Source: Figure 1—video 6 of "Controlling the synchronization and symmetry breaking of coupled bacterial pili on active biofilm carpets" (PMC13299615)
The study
The authors grow colonies (biofilms) of the bacterium Pseudomonas nitroreducens on nutrient-poor NGM agar plates, film their surfaces by time-lapse microscopy, and study the behaviour of the bacteria, the part played by their type IV pili, and the effects of growth conditions, moisture and temperature.

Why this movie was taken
It is part of a close-up comparison of individual bacteria in different regions of a colony, from the growing edge to the centre. This movie shows the centre; a companion movie shows the edge. The caption does not name the strain; from the text it is most likely P. nitroreducens, with no treatment mentioned. Single panel, field about 50 × 50 µm. The paper used oblique or polarised light, which is sensitive to surface topography; which was used here is not stated. No fluorescent marker is mentioned. The meaning of the colours is not stated; elsewhere, false-coloured differences between successive images were overlaid. The methods give 10 s between images in general, but this is not confirmed for this movie, and no clock is visible in the two frames seen.

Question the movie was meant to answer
What do individual bacteria at the biofilm centre do over time, and does the appearance of the surface change?

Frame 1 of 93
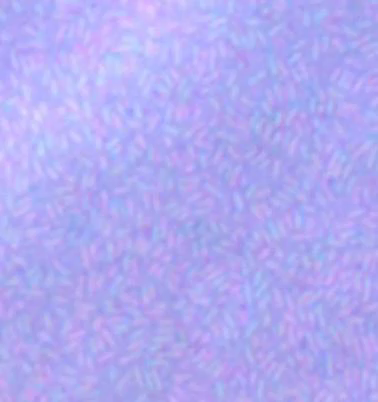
The centre of this colony is a crowded layer of rod-shaped bacteria, most likely *Pseudomonas nitroreducens*, living on nutrient-poor agar. Each cell is about 2 µm long, and the rods seen here form the top of what is probably a multilayered mat held in a thin film of water and secreted matrix. In other pseudomonads, type IV pili extend from the cell pole, grip a surface or a neighbour and retract, dragging the cell forward in twitching motility; whether cells packed this tightly can still move, singly or together, is what the movie can test.

At the start the cells cover the whole field, with no bare agar. They lie in many directions, and only small groups of neighbours run parallel, as expected when rods align by contact but nothing imposes a shared direction over tens of micrometres. No streams, vortices or long rafts stand out. One side of the field is broadly brighter; since the illumination is sensitive to topography, the surface there may be gently tilted or raised, though uneven lighting would look similar. The cells also differ in tint, which could reflect orientation, depth or movement between images, so one frame cannot show whether they are moving. The later frames must show whether these cells keep their neighbours and whether the surface changes with them.

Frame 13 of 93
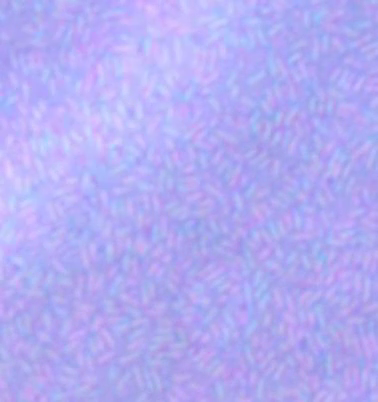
A wave of small, shared displacement is passing through the cells at the centre, and the moving bright zone marks it. The zone advances by a few micrometres toward the middle of the field, and the corner behind it darkens. Just ahead of it, whole patches of rods are pushed forward together, in the direction the zone travels, by roughly 0.15 µm. In the corner it has left, patches slip back by about 0.2 µm. Farther ahead, rods and small parallel groups hold their positions, angles and neighbours, so the movement belongs to the zone and is not drift of the whole view.

Each shift is under a tenth of a cell length, and the rods do not travel with the zone, so it is not a raft of migrating cells. A small dark gap between two rods, present from the start, also keeps its neighbours. The simplest reading is a cohesive layer, held by crowding, matrix or adhesion, that swings and tilts as a wave passes. A sloping fluid film that bends the light could exaggerate the shifts. Some rods on the bright side can no longer be matched, which may reflect tilt or true turning. Still rods keep their tint, which makes movement between images an unlikely source of the tints.

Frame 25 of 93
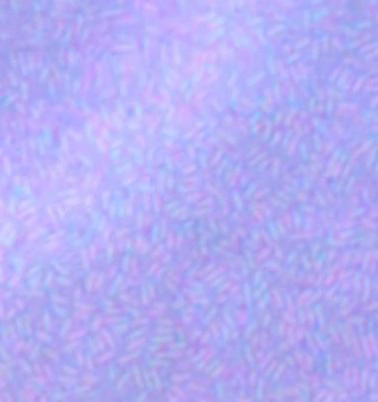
The wave moves on through the central layer, and the cells answer it in a set order. The bright zone continues steadily by about 4 µm, and the corner behind it darkens further, so it now looks like a diagonal band with two flanks. Rods 3-8 µm ahead of it creep forward by about 0.1 µm, those under it show little net shift because they are turning from forward to backward, and those just behind slip back by about 0.2 µm. The dark gap and the upright rods around it, which began on the leading side, take part in this reversal while keeping their neighbours. Light drifting over still cells would not move them forward and then back in step with the band.

Far ahead, rods and parallel groups stay almost still. Within and just behind the band, some rods fade or can no longer be matched, and rods become visible in a patch that had looked smooth. Tilting and small pulls may change which cells show, and changing focus on the slope could do the same. Retracting pili could supply the pulls, but the movie does not show what drives the cells.

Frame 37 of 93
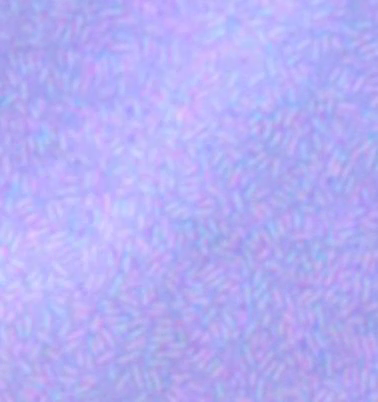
The same forward-then-back swing is now reaching cells that had been still. The bright band moves about 4 µm at an even pace. Rods just ahead of it shift forward by about 0.14 µm, and rods just behind shift back by about the same amount, while rods and parallel stacks far ahead keep their places and angles. The dark gap, a small ring-like cluster and a few slanted rods beside it keep their neighbours but drift back together by about a tenth of a micrometre, as one patch of a cohesive sheet would.

Rods fade as the band reaches them, including a pair just ahead of its earlier position, while short rods become distinct in a formerly smooth patch behind it. Changing slope or focus therefore hides and reveals cells, so some apparent turnover is probably not real exchange. A second dark spot deepens near the first gap just after the band has passed. Cells ahead are moving forward while cells behind move back, so the sheet should be squeezed in front of the band and stretched behind it, and stretching could open such gaps. No directed twitching or cell stream is evident.

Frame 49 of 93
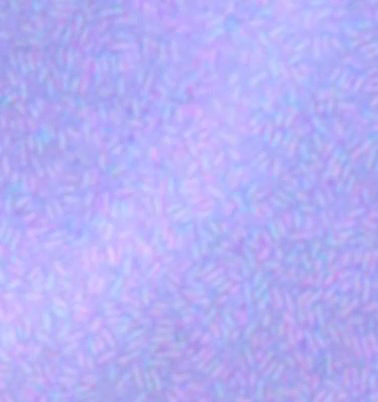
The central layer carries the wave onward while its cells only swing about their places. The bright band moves roughly another 4-5 µm toward and past the middle of the field, and the flank behind it darkens. Each recorded image is repeated three times in the file, so the band advances about 1.1 µm per image; if images are 10 s apart, that is 6-7 µm per minute, but the interval is unconfirmed. Rods just ahead move forward by about 0.15 µm, and those just behind move back by about 0.2 µm. Cells are therefore much slower than the wave, at most about 4% of its speed.

The cells already passed show what the wave leaves behind. Upright rods there become distinct again in groups without streaming along with the band, and two dark gaps persist beside them. At the leading side, a stack of parallel rods loses definition as the band reaches it, while a slanted pair beside it remains. Most of the deformation therefore passes without neighbour exchange.

Small pulls by pili, made in sequence from patch to patch, could push and tilt the cells without transporting them; fluid or deeper cells moving could do the same. None of these is visible.

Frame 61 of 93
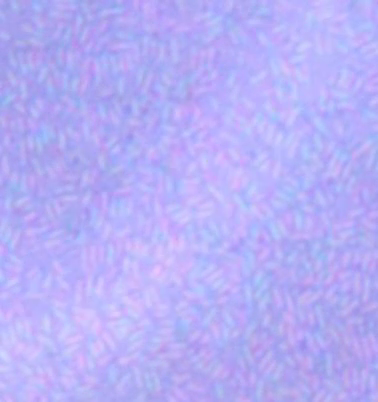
The wave keeps passing through the central cells, which swing forward as it comes and back once it has gone. The band moves steadily by about another 4-5 µm, so cells near the middle that lay ahead of it are now under it. These had been pushed forward by about 0.3 µm from where they started, and near the crest they stop and begin to return. Rods just behind slip back by nearly 0.2 µm during this interval, and those more than 15 µm behind have almost stopped.

Behind the band, parallel upright rods stand out more clearly with the same neighbours, and the two dark gaps and a small persistent bright patch remain with them. A few more dark spots and a thin dark seam between rods sharpen there, perhaps gaps opened as the returning sheet is stretched, or shallow hollows exposed as it tilts away. On the leading side, some rods lose definition in a newly smooth patch, while the slanted pair near the middle remains and farther rods hold their arrangement.

So the fading and reappearance go with real shared movement and slope change, not with wholesale cell exchange. The push could come from pili pulling in sequence or from movement below, and neither is visible.

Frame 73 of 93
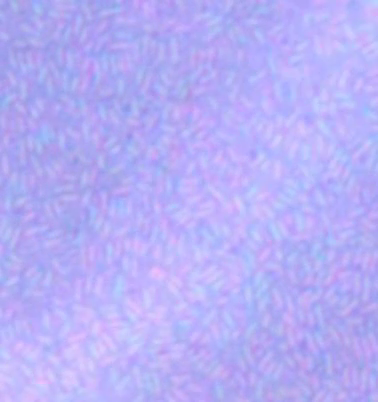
The central layer still lets the wave pass while keeping its cells with their neighbours. The band advances steadily by about 4 µm. The upright parallel rods and the slanted rods near the middle, now on its trailing side, have turned round: their patches move back together by 0.1-0.15 µm, while rods just ahead of the band move forward by a similar amount. A mat that swings and tilts like this, with no mixing, is behaving more like a soft solid than a fluid.

A few cells change more abruptly. On the trailing side of the band, one upright rod brightens late in the interval and stays bright, and a nearby slanted bright cell becomes a compact spot. Each change involves about one cell length while adjacent rods keep their arrangement, so single cells may be tipping or rising, perhaps by pilus pulling or pushed from below. Farther behind, two dark spots beside a stack of rods fade while others persist. Slight cell shifts or fluid may have filled them, but changing slope could also hide them. Nothing yet identifies what drives the wave.

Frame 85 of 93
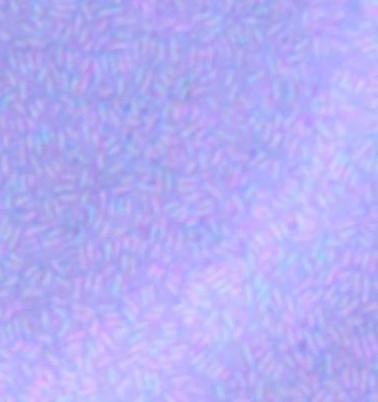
Another set of cells is now pushed forward while those behind the wave return. The band advances steadily by about 4-5 µm, so a cluster of slanted rods that lay on its leading side now sits within it, brighter but with the same neighbours. Cells just ahead of it are pushed forward by about 0.1 µm in this interval. Behind it, the parallel stacks and slanted rods near the middle move back by up to about 0.2 µm and have now slipped slightly past their starting positions. Several dark gaps move back with them, so the patches keep their internal arrangement.

The compact spot left by the tipped-looking cell stays among the same neighbours but dims as the band moves off, so slope probably contributed to its earlier brightness. Ahead, a curved row of rods loses definition and a smooth patch appears beside it, while a pale patch nearby gives way to distinct rods. Some of these cells may be tipping or shifting, though slope or focus could do the same.

A cohesive mat that is pushed and released in sequence, by small pilus pulls or from below, fits this best.

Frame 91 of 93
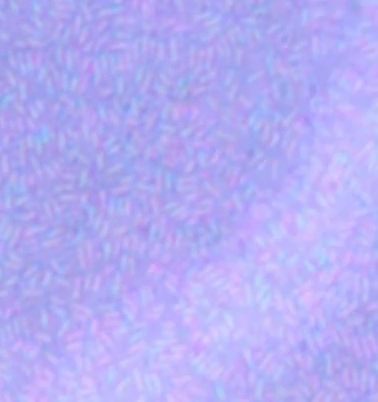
The central layer ends as crowded as it began, with the wave still crossing it. Over this shorter interval the bright band moves on by about 2 µm, and the dark flank ahead of it shrinks. Rods just ahead are still being pushed forward by about 0.1 µm, and rods just behind are slipping back by slightly more, at the same pace as before. The slanted cluster that the band reached earlier keeps its neighbours, and the compact spot and parallel stacks behind it return together.

Under the band, a dark gap and its bright neighbouring rod blur, and a smooth patch brightens. A bright spot emerges late among slanted rods at the leading side, too recently to tell a tipping cell from a passing glint.

Taken together, the notes describe cells that swing forward by about 0.3 µm as the band arrives and back by about 0.6 µm after it, in patches and without streams or mixing. A wave of coordinated movement and tilt in a cohesive mat explains this better than drifting light. Small pilus pulls in sequence, deeper cells or fluid could drive it, but the movie identifies no driver.

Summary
The centre of this colony is a crowded mat of rods, probably held together by contact, matrix and perhaps pili, through which a wave passes. At frame 1 the rods cover the field in many orientations, with short parallel stacks, and a bright zone lies to one side. By frame 25 this zone is a diagonal band, by frame 49 it reaches the middle, by frame 73 it lies beyond it, and by frame 91 it approaches the opposite side. It travels roughly 33-36 µm fairly steadily. The file repeats each image three times, so this takes 31 images, at about 1.1 µm per image; if images are 10 s apart, that is about 5 minutes, or 6-7 µm per minute.

The cells are not carried along, but they do move. As the band approaches, each patch of rods is pushed forward by about 0.3 µm; near the crest it reverses, and then it slips back by about 0.6 µm, ending somewhat behind its start. Many rods fade or brighten as the band passes, then reappear with recognisable neighbours. This is a travelling wave of displacement and probably tilt in a cohesive layer. Companion movies of these biofilms, described as metachronal waves, show trains of such fronts about 100 µm apart, so this movie probably shows about a third of one cycle. Pilus pulls in sequence, deeper cells or fluid could drive it, but none is visible.

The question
The movie largely answers this. Individual bacteria at the centre stay with their neighbours and swing back and forth together by less than half a cell length; no stream or sustained twitching is visible. The slanted pair near the middle and the parallel stacks can be followed through frames 1, 25, 49, 73 and 91.

The surface appearance clearly changes: the bright band crosses the field over those frames, and cell movement is locked to it, forward ahead and backward behind. Drifting light alone would not do this, although bending of light by a sloping film could exaggerate the shifts. Height and tilt are not measured, pili are not visible, and comparison with the edge needs the companion movie.

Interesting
1. The cells are far slower than the wave, at most about 4% of its speed. For a steadily travelling pattern this means that the mat is squeezed by about 4% ahead of the crest and stretched by about 4% behind it, and a dark gap does deepen just behind the band. I am fairly sure of the forward-and-back swing, less of the gap's cause. Pilus-retraction mutants and surface interferometry would test what drives it.

2. Rods keep their neighbours and angles after the band passes, so the mat deforms largely without mixing, like a soft solid. They had not returned to their exact starting places when the movie ended; the next wave may push them forward again. A recording of several cycles with sparse fluorescent cells would show whether the loop closes.

3. The overview movie of these waves shows a period of about 9 images, or about 11 µm of travel per image, ten times the step seen here. Either the close-up was taken about ten times faster, or its wave is slower, so the speed per minute above may be too low. A recorded clock would settle this.

4. A few cells change alone: one slanted cell becomes a compact bright spot by frame 73 and stays among its neighbours, dimmer, at frame 91. It may have tipped upright, perhaps by pilus pulling or pressure from below. My confidence is low, because slope and focus also change there. Confocal stacks of labelled cells, with and without pili, would show its orientation.

